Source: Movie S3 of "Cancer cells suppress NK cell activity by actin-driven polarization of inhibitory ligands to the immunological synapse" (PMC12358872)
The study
The authors mix human breast cancer cells with NK cells, which can kill them, and study the actin cytoskeleton of the cancer (target) cell where the two cells touch, and how it relates to NK cell activity.

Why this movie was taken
It is one of a set of live recordings of single target cells with primary NK cells from healthy donors. Target cells are MDA-MB-231 expressing Emerald-LifeAct (green, labels F-actin), on poly-D-lysine-coated slides at 37 °C; no drug treatment is described. NK cells, added at the start of recording, carry the dye CMRA (red). SYTOX Blue in the medium (shown cyan) marks dead cells. Confocal time-lapse. Left panel: colour overlay, apparently on a grey transmitted-light image. Right panel: F-actin signal alone in pseudocolour; no colour key is given, but red appears to be the strongest signal. No clock or scale bar is visible in the frames supplied; frame interval and scale are not stated.

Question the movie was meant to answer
Does the target cell's F-actin change when NK cells touch it, and if so where and when, and does the target cell survive?

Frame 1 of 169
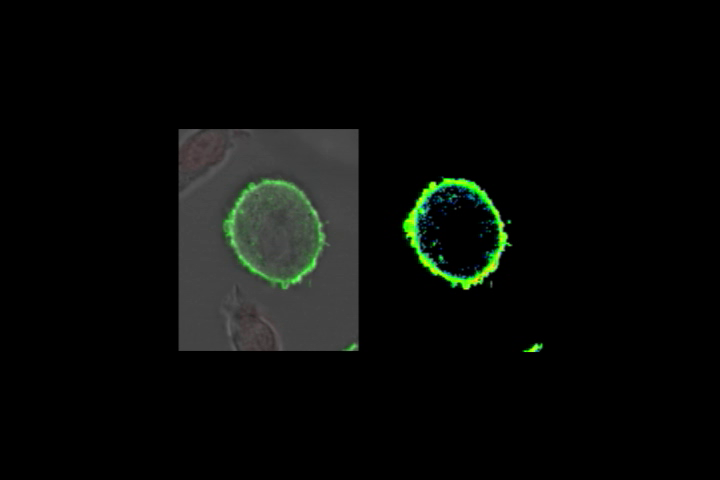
The target is a single MDA-MB-231 breast cancer cell, rounded on its poly-D-lysine coating, and it is still at rest with respect to attack. Its F-actin, reported by Emerald-LifeAct, is concentrated in the cortex, the thin actomyosin shell under the membrane that sets tension and shape. The shell is continuous around the cell and bears small ruffles, knobs and a few fine spikes, while the interior holds sparse puncta over a faint, diffuse signal, roughly a quarter as strong as the cortex and probably partly unbound reporter. The shell is not perfectly even: one flank bulges slightly and the lower rim has a few stronger spots, set to one side of the nearer NK cell rather than facing it. With no contact anywhere, this is baseline variation to judge later changes against.

Two CMRA-loaded NK cells lie close by, both elongated, as motile lymphocytes often are. The nearer one has a tapered process directed toward the target, but a clear gap remains, and a still frame cannot show which way it is crawling.

In general, an NK cell that engages a target builds an immune synapse, polarises its lytic granules and releases perforin and granzymes there. The experiment asks whether the target's own cortex responds at that contact, by gathering or losing F-actin, and whether the cell survives. No SYTOX Blue has entered it, so its membrane is intact.

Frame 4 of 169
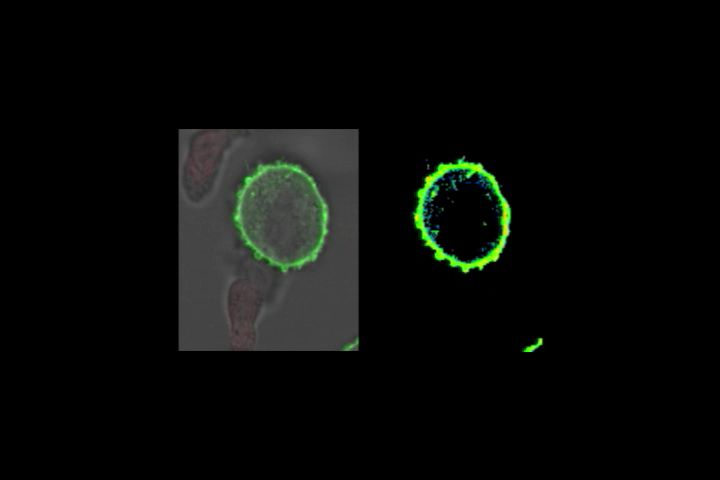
The nearer NK cell is now crawling toward the target. Its dye-filled body has advanced, and the narrow process has given way to a blunt front with a faint, thin veil ahead of it. This is probably a lamellipodium, a flat sheet pushed out by the NK cell's own actin, which carries no label here. The veil reaches the near edge of the target, so first touch may be starting, but a firm synapse is not evident. The second NK cell has also moved and changed shape.

The target has shifted away from the advancing NK cell, much more than the neighbouring cell at the edge of the field, so stage drift alone does not explain it. It is probably loosely attached and being nudged or rolling.

Its cortex keeps remodelling: the flank bulge has resolved into separate knobs, and the strongest F-actin now lies on the side away from the nearer NK cell. No F-actin has gathered where the veil approaches, and SYTOX Blue remains excluded.

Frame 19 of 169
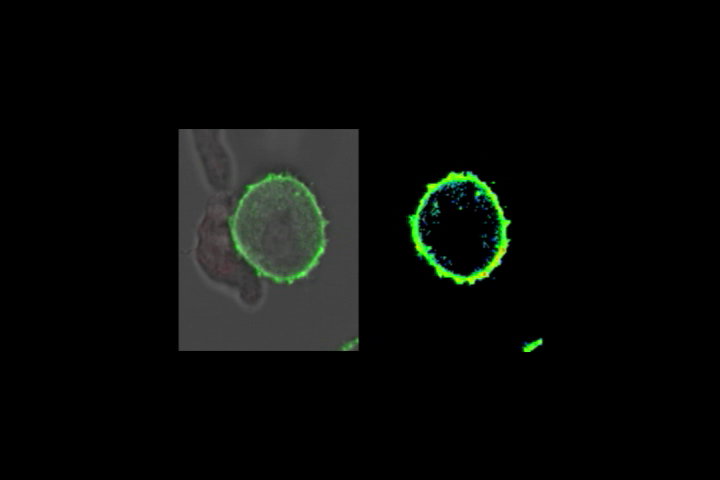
The nearer NK cell has made contact and is now spreading along the target. It first pressed a rounded front against the cancer cell, trailing a knob that resembles a uropod, the rear of a crawling lymphocyte. It then extended along the flank until its body lay lengthwise against the membrane. This broad apposition suits adhesion and scanning, probably through integrins such as LFA-1, but shape alone cannot show that a lytic synapse has formed. The second NK cell has also stretched toward the pair, its tip close to or touching the first NK cell.

The target's cortex has not clearly answered. F-actin under the NK cell stays continuous, without lasting enrichment or clearing; its small thickenings match those elsewhere, and the strongest patches keep to the far side. Knobs and spikes still come and go all round, so this is ordinary cortical turnover. The target has shifted again, consistent with loose attachment and tugging or pushing by the NK cell. SYTOX Blue remains excluded, so contact has not yet breached its membrane.

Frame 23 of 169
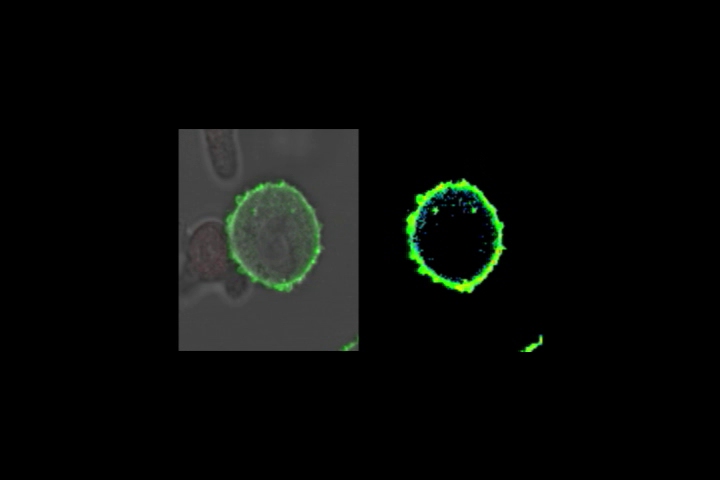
The nearer NK cell has stopped lying stretched along the target and has drawn its body into a compact, rounded shape, still pressed against the same flank with its small knob tucked beside the contact. Lymphocytes often round up when they halt on a target and form a synapse, but a pause in scanning would look similar. The second NK cell has pulled back, so any contact it made was brief.

The target's cortex is now less even on the NK-facing side. Broad, rounded F-actin swellings have appeared there, one at the upper margin of the contact and others lower along it, with a thinner, weaker stretch between. This may be early local remodelling, from NK pushing or receptor signalling. However, a similar knob lies beyond the contact and knobs formed before touch, so it needs to persist. The strongest F-actin is still elsewhere, so there is no clear synaptic accumulation. SYTOX Blue remains excluded.

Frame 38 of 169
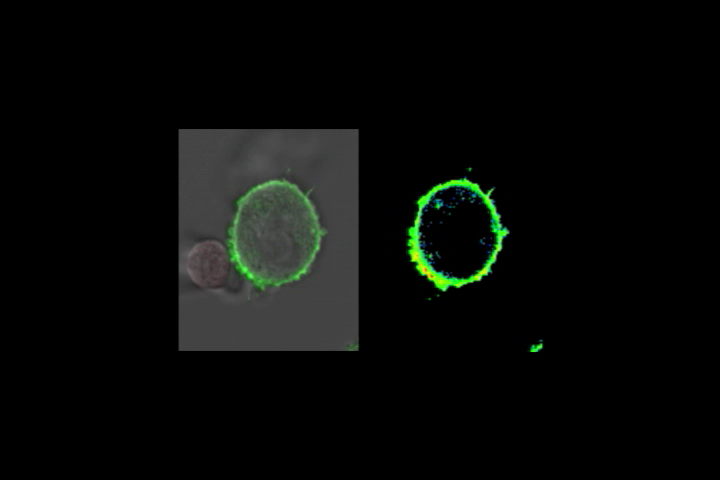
The target now concentrates F-actin on its NK-facing lower flank, the first candidate response at the contact. The earlier swellings there did not persist: the cortex smoothed as the NK cell briefly elongated, and the strongest signal stayed on the far lower side. The NK cell then rounded up again, its knob still beside the target. Only late in this interval did the cortex thicken into a knobbly band, lifting this lower flank to about 1.7 times the cell's average F-actin, where it had been near or below average. The peak lies beside the NK cell's uropod-like knob, at the lower edge of the contact; the cortex opposite the middle of the NK body is only about average. A knob and a spike elsewhere on the target kept their places, so rotation of an existing patch is unlikely.

Contact signalling or NK pulling probably drives local actin assembly, perhaps as packed microvilli or ruffles; membrane folding could also brighten the band. Earlier patches came and went, so persistence will be the test.

The second NK cell has left the field, and a blurred structure out of the plane of focus has appeared above the target. SYTOX Blue remains excluded, so the target is reacting with its membrane intact.

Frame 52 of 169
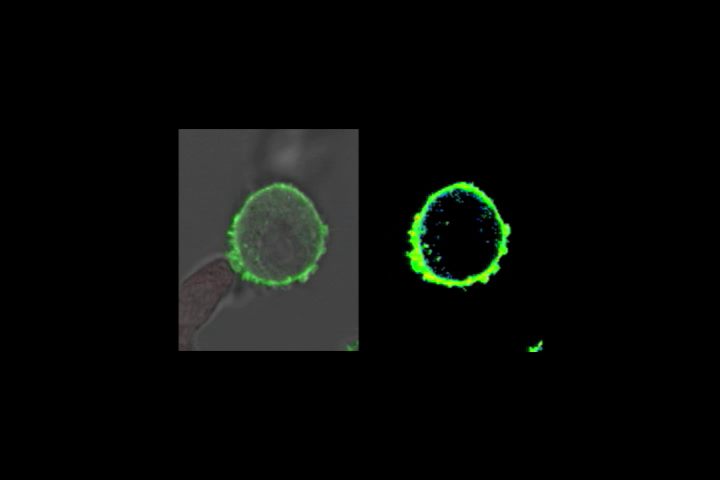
The NK cell keeps its hold on the target but narrows it to one end. It flattened broadly against the flank, rounded up again, then stretched outward until only its tapered tip touched the cancer cell. This could be an NK cell crawling off with its trailing end still attached, or one pulling on a firm adhesion; either way, it is not settled in a stable synapse.

The target's actin response has partly persisted. The strong band at the contact lasted at first, then lost its peak as F-actin spread along the facing flank and underside. Rounded, actin-rimmed swellings appeared beside and above the contact, probably blebs rebuilding their cortex. They have since shrunk into knobs, and a thick cluster remains at the NK tip, while the opposite upper cortex stays thin and smooth. Similar knobs on the far lower flank, however, suggest wider cortical activation or contractility as well as local assembly.

SYTOX Blue remains excluded, so this blebbing is not yet lethal.

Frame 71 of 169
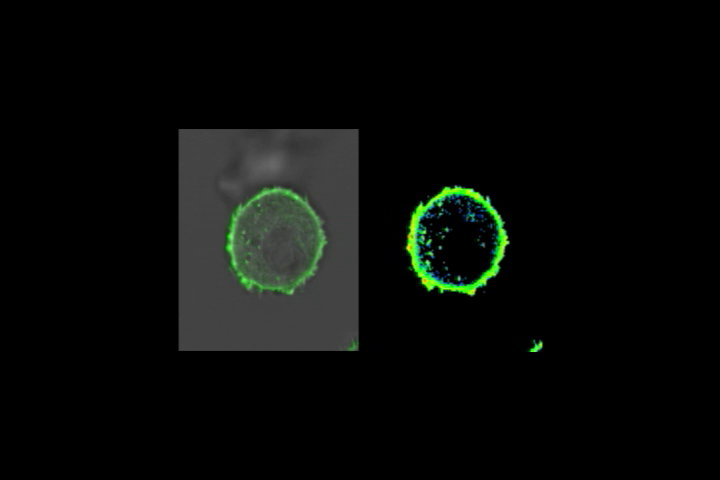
The NK cell has let go and left without visibly killing the target. A gap had opened between its blunt end and the cortex at the start of this interval; its body then withdrew and passed out of the field, which favours crawling off over pulling from a settled synapse. A fine strand, carrying a faint speck of LifeAct, first ran from the contacted flank to the receding cell, then from the target's lower flank toward where it had gone, and disappeared. It was probably a membrane tether drawn from the target, or a retraction fibre held by the last adhesions.

The target's cortical bias strengthened after release. F-actin along the middle of the formerly contacted flank rose above its level during contact, to nearly 1.2 times the cell's average, with new strong foci, although the thick cluster left at the NK tip thinned. So the response does not simply stop when the NK cell lets go; slow signalling, relaxation of pulled membrane or the cell's own rhythm could explain the late rise. The cortex stayed active more widely too: a finger-like bleb and smaller swellings emerged on the underside and shrank back, and another actin-rimmed swelling on the contacted flank flattened.

SYTOX Blue remains excluded, so the membrane has survived so far; delayed death is still possible. The blurred, out-of-plane structure above the upper flank may be another cell.

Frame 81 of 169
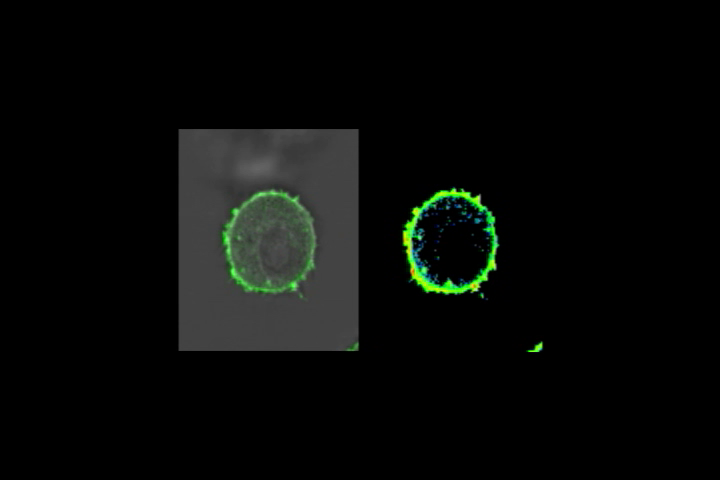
With no NK cell in contact, the target keeps its lopsided cortex, so whatever set up this bias does not need continuous contact to maintain it. F-actin still peaks along the formerly contacted flank and its lower corner, while the opposite side has become thinner. The peaks move within that flank, so the cell is probably renewing actin there rather than carrying a fixed scar. Sustained Rho-family signalling could do this, but the cell's own polarity is an alternative because patches also varied before contact.

Small protrusions turn over around the cell. A spike on the contacted flank and a small rounded, actin-rimmed swelling below it appeared and were resorbed. A projection on the far underside became a fine, broken strand, probably a retraction fibre; its knob is locally bright. The cell's outline has narrowed modestly, through contraction or a slight change in focal plane.

The nucleus remains visible and SYTOX Blue is excluded, so there is no sign of delayed killing yet. The blurred structure above remains out of plane and unidentified.

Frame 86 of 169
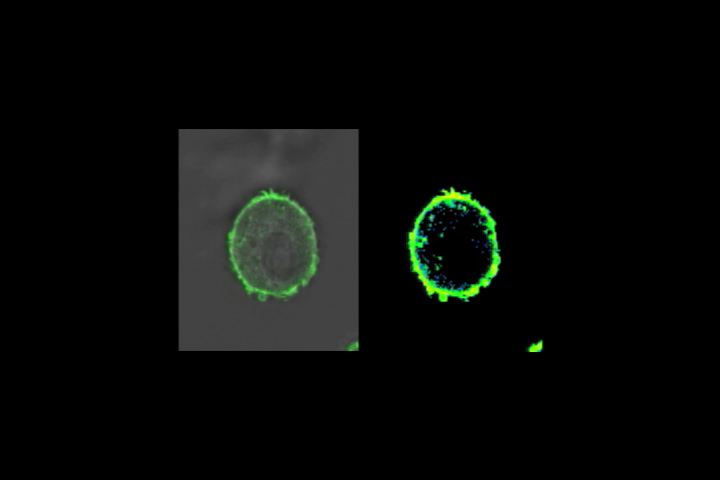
The target is losing the cortical bias left by the NK cell. The formerly contacted flank has thinned and its strongest F-actin peaks have faded, leaving brighter spots mainly toward its lower corner. This weakens my earlier suggestion of sustained signalling on that flank: the enrichment outlasted contact but looks temporary, as expected if cortical filaments turn over without a continuing local stimulus.

F-actin is now stronger at the upper pole, where a tuft of fine spikes has formed, and in knobs along the underside. A small rounded swelling with an actin rim has emerged low on the cell, probably a bleb rebuilding its cortex, while the broken strand is no longer visible. Small actin-edged hollows just inside the cortex could be macropinosomes or membrane folds.

The blurred structure above has changed shape and position, so it may be a motile cell. It shows no CMRA in this plane, and no contact with the tuft is evident. SYTOX Blue remains excluded.

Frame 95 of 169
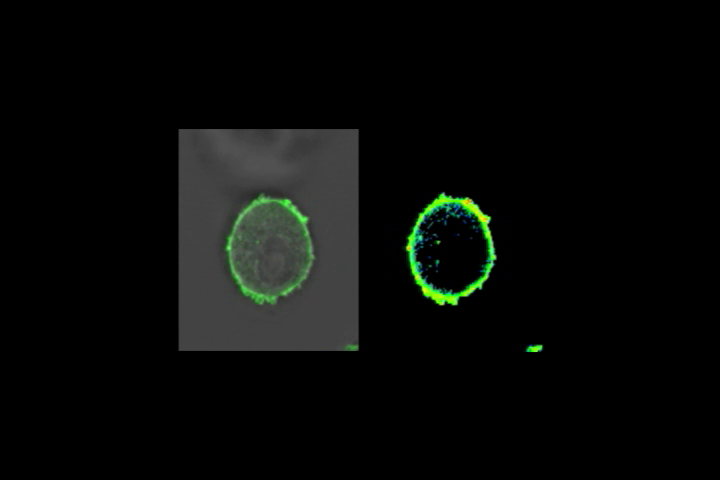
The target is building a new F-actin-rich zone at its upper pole and adjoining shoulder, with no CMRA-labelled NK cell touching it. The spike tuft first gave way to broader knobs, while a forked spike stood out on the shoulder. By the end a bright knob occupied about the spike's position, joined to the pole by a thickened cortical band that now holds most of the strongest LifeAct signal. Local actin assembly or spikes folding back into the membrane could both produce this. Meanwhile a bright patch low on the cell faded and the underside swellings were remodelled, so F-actin is redistributing around the cortex.

The blurred structure above has become broader and rounded, which supports a motile cell above or below this plane. Unseen contact could be prompting the new zone, but spontaneous turnover remains equally possible.

A small F-actin fleck beside a lower-flank knob appeared and vanished, perhaps part of an out-of-plane fibre or a shed fragment. SYTOX Blue is still excluded.

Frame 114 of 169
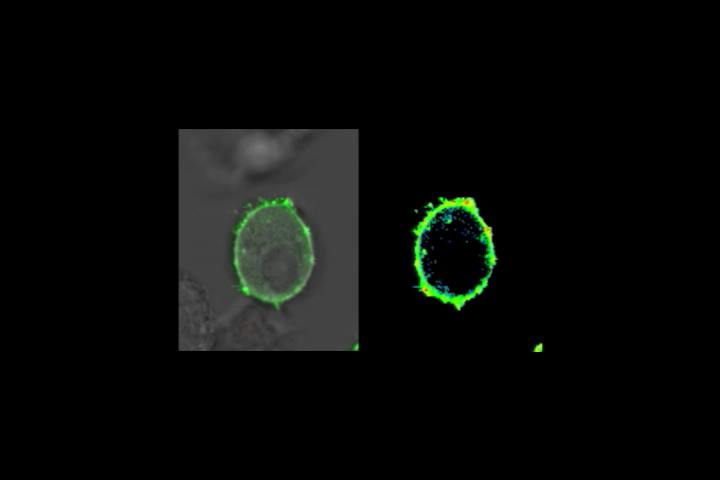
The target still looks intact, and NK cells are gathering round it again. A faintly CMRA-positive cell has come in from below behind a broad, thin front and now lies just under the target, a veil reaching the cancer cell's underside, so a second engagement may be starting. Another CMRA-tinted body appeared briefly beside the blurred structure above, which makes NK cells on that side more likely. A large granular cell on the lower side shows neither CMRA nor LifeAct, so its identity is open.

The shoulder zone I described first grew into a large forked protrusion, then collapsed into smooth cortex with no contact visible in this plane, so that assembly was transient. Fine filopodia-like strands next sprouted from the lower flank and gave way to stubby, F-actin-rich projections. Now a bright knob remains at the lower corner of the flank contacted first, and a pointed protrusion faces the arriving NK cell. The upper pole has brightened and sprouted spikes again too, so the response is not confined to one contact.

The target has also been narrowing: its optical section is now about a seventh smaller than at the start, through contraction or a change in the level at which the cell is cut. SYTOX Blue remains excluded, so this is not accompanied by membrane failure.

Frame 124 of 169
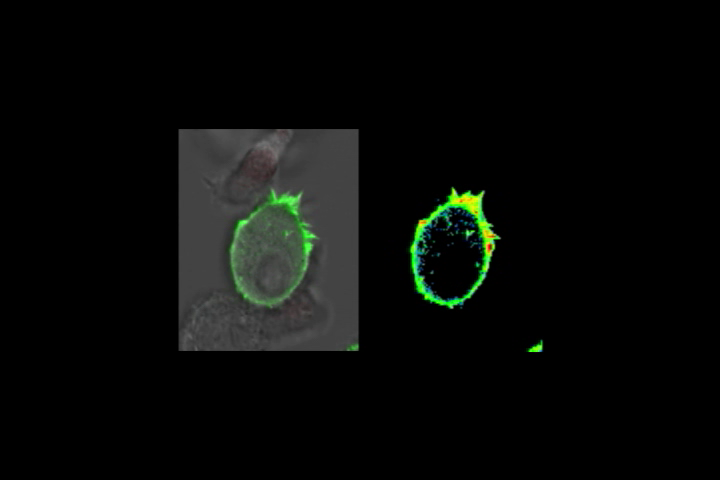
The target is now flanked by NK cells and is shifting F-actin to its upper half. The blurred structure above has very probably proved to be an NK cell: a CMRA-positive body came into focus there and advanced, and its veiled front now reaches the edge of the upper pole. The target's spike tuft lengthened as this cell approached, then filled in at its base to form a broad, F-actin-rich cap. The cap sits beside the NK front rather than squarely under it, and the pole was already brightening, so contact may be amplifying existing assembly rather than starting it.

The lower NK cell has spread beneath the target and sends a thin process up the flank. That process first ended just short of a small spike; it now ends against a strong F-actin patch, with a row of spikes immediately above it. So this flank accumulation, like the polar one, borders the NK cell's advancing edge. The spike was there before the process arrived, which again suggests reinforcement rather than a fresh start.

Contact alone does not explain the pattern. Along the broad base of the lower NK cell, with the large granular cell pressed alongside, the cortex has lost its pointed protrusion and knob and become thin and smooth. Competition for actin or pressure from below could contribute. SYTOX Blue remains excluded.

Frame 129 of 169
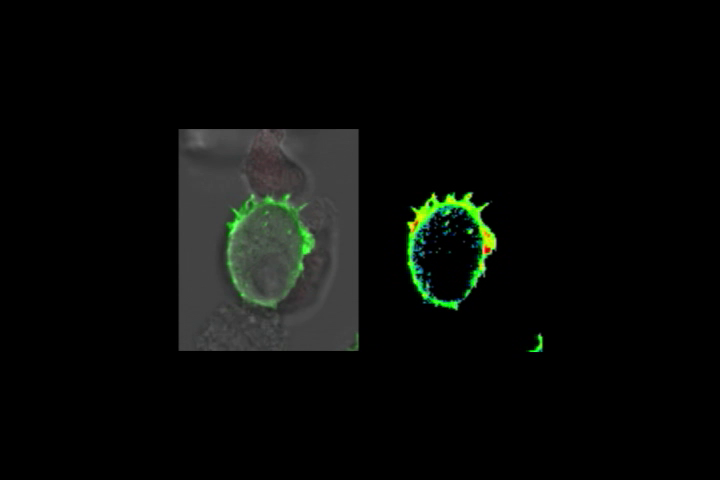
The target is now held on two sides by NK cells, and its F-actin has reorganised differently at each contact. The lower NK cell has spread up along the flank, with its CMRA-positive body low and a broad, thin veil passing the flank and reaching toward the shoulder. Within the stretch this NK cell covers, the target's separate spikes have merged into a thick knob holding its strongest LifeAct signal. This is the best candidate for contact-associated accumulation since the first engagement, but spikes and a peak already stood there at the NK cell's leading edge, so the NK cell may have reinforced or compressed existing actin. Further down, beside the same NK cell's body, the cortex is thin and locally almost broken.

The upper NK cell has moved squarely onto the pole. There the dense cap has dispersed into a row of discrete spikes, which weakens my suggestion that contact was amplifying it. The opposite shoulder has also gained F-actin and spikes; no NK body lies on it now, but the upper NK cell's veiled front had been close to it, so this could be either a trace of that approach or wider cortical activation. SYTOX Blue remains excluded.

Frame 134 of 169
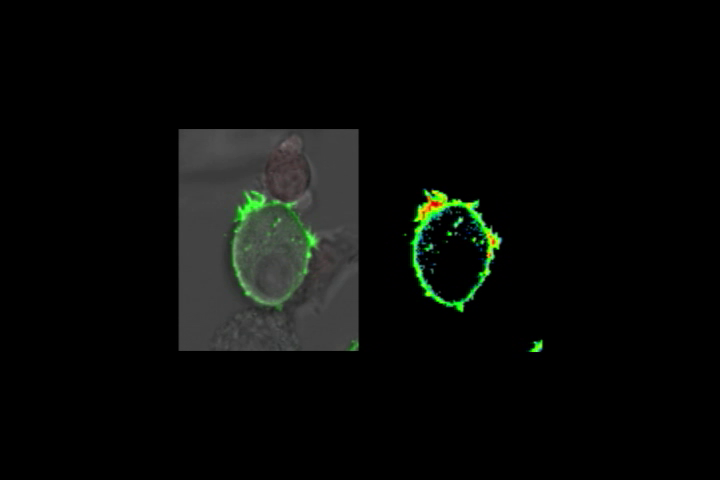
The upper NK cell has rounded up on the target's pole, with a small uropod-like knob pointing away and thin veils beside the contact, so it may be halting there rather than passing over. The target's spikes beneath it have gone, leaving a thin, fairly smooth cortex, while the adjoining shoulder has built a dense, spiky cluster that now holds the strongest LifeAct signal. The F-actin therefore borders this contact instead of filling it. The NK cell may be flattening protrusions or pushing them aside, with local assembly at its edge, but this shoulder was already gaining actin.

The lower NK cell has pulled its veil back from the opposite shoulder and spread outward, still near the flank. The thick knob there has shrunk but remains enriched, which fits partial dependence on contact or compression. The nearly broken cortex below is continuous again, so that gap was not lasting damage.

A few interior actin puncta have become more distinct, possibly on endosomes. SYTOX Blue remains excluded.

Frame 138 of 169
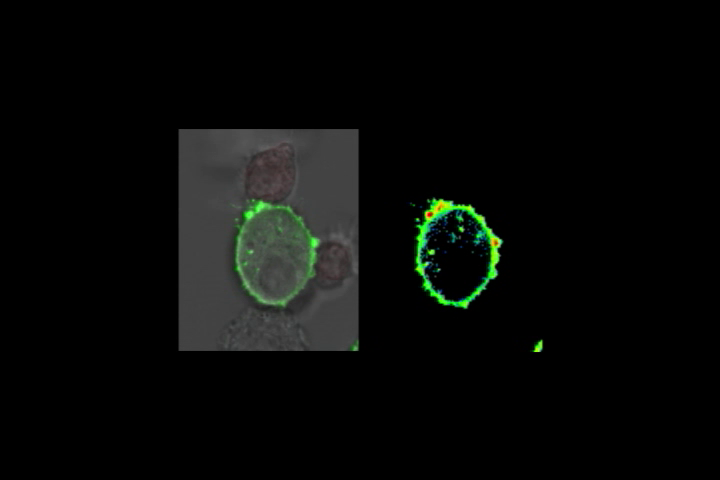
Both NK cells now press compact bodies against the target, and F-actin lies at each contact, though probably by different routes. The lower NK cell has drawn in its spread veil and rounded up on the flank, as lymphocytes often do when they halt on a target. Along its face, the target's cortex has thickened into a band running from the shrunken upper knob to a smaller knob near the contact's lower edge. This is a closer spatial match than before and suggests local assembly, although membrane folded by pressure could look similar.

The upper NK cell has moved sideways toward the actin-rich shoulder, so F-actin no longer simply borders that contact. Here the NK cell came to existing actin. The shoulder's long spikes have collapsed into a lower, knobbly mass with one intense round focus, probably through retraction or compression. Fine broken strands beside it may be retraction fibres or spikes leaving the focal plane.

SYTOX Blue remains excluded, so neither contact has visibly breached the membrane.

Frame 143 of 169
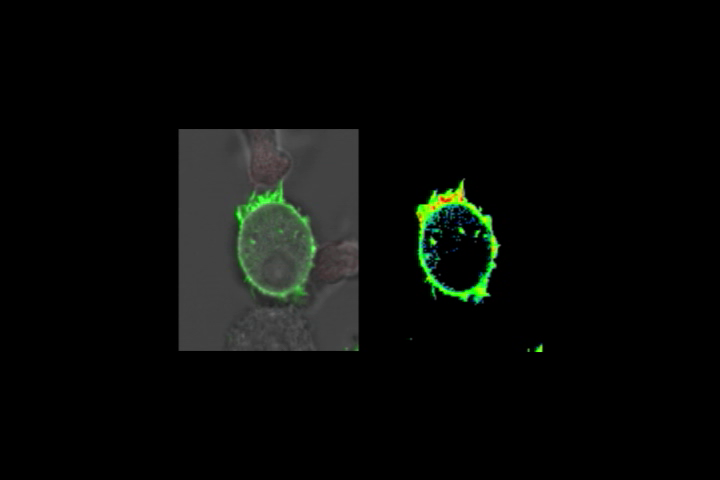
The target has built a broad, spiky F-actin cap facing the upper NK cell, the strongest accumulation at this contact so far. The NK cell has stretched outward and its blunt front has backed off the cortex, while the target's spikes span the gap and the tallest reaches the NK edge. Its pull may be drawing adherent protrusions into actin-filled tethers. But the thickened, intense base, now spread across the pole instead of one round focus on the shoulder, also suggests new assembly. Much of this actin was already on the shoulder, so the NK cell probably redirected and amplified it.

The lower NK cell has also elongated outward, leaving a narrower contact, and the target's band there has thinned to a weak mid-flank peak. This fits a response that needs close contact or compression. Spikes have sprouted just below that contact, with a fine strand on the opposite lower flank, so activation remains wider than the synapses. SYTOX Blue remains excluded.

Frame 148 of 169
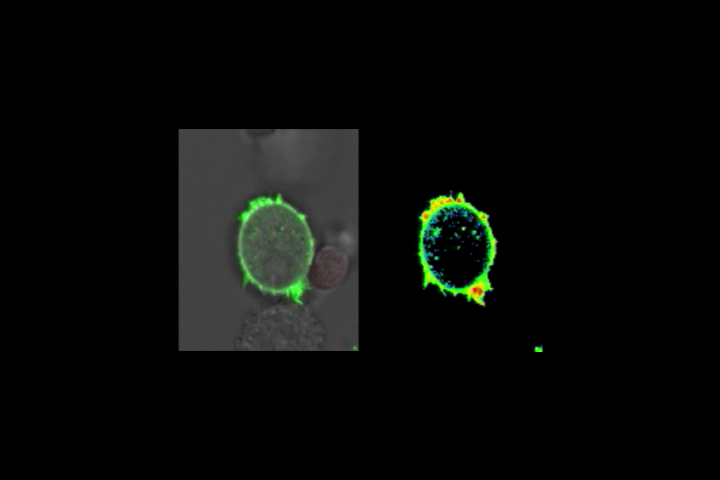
The upper NK cell has let go of the target and largely left the field, without visible killing. The target's tall spikes shortened as it went, which fits adherent protrusions being held under tension, although ordinary retraction would look the same. The actin-rich base has survived as a low, knobbly cap with several separate foci, so stretching by the NK cell alone does not explain the accumulation; like the first response, it is outlasting contact.

The lower NK cell has drawn back into a compact sphere against the lower flank. At the corner just below it, the target's modest spikes have grown into a dense F-actin mass with one of the strongest foci on the cell, probably through local assembly. Yet this mass lies at the contact's edge, and its tip points toward the granular cell, so either neighbour could be involved. The cortex directly along the NK cell remains comparatively thin and smooth.

SYTOX Blue remains excluded, so the target's membrane is still intact.

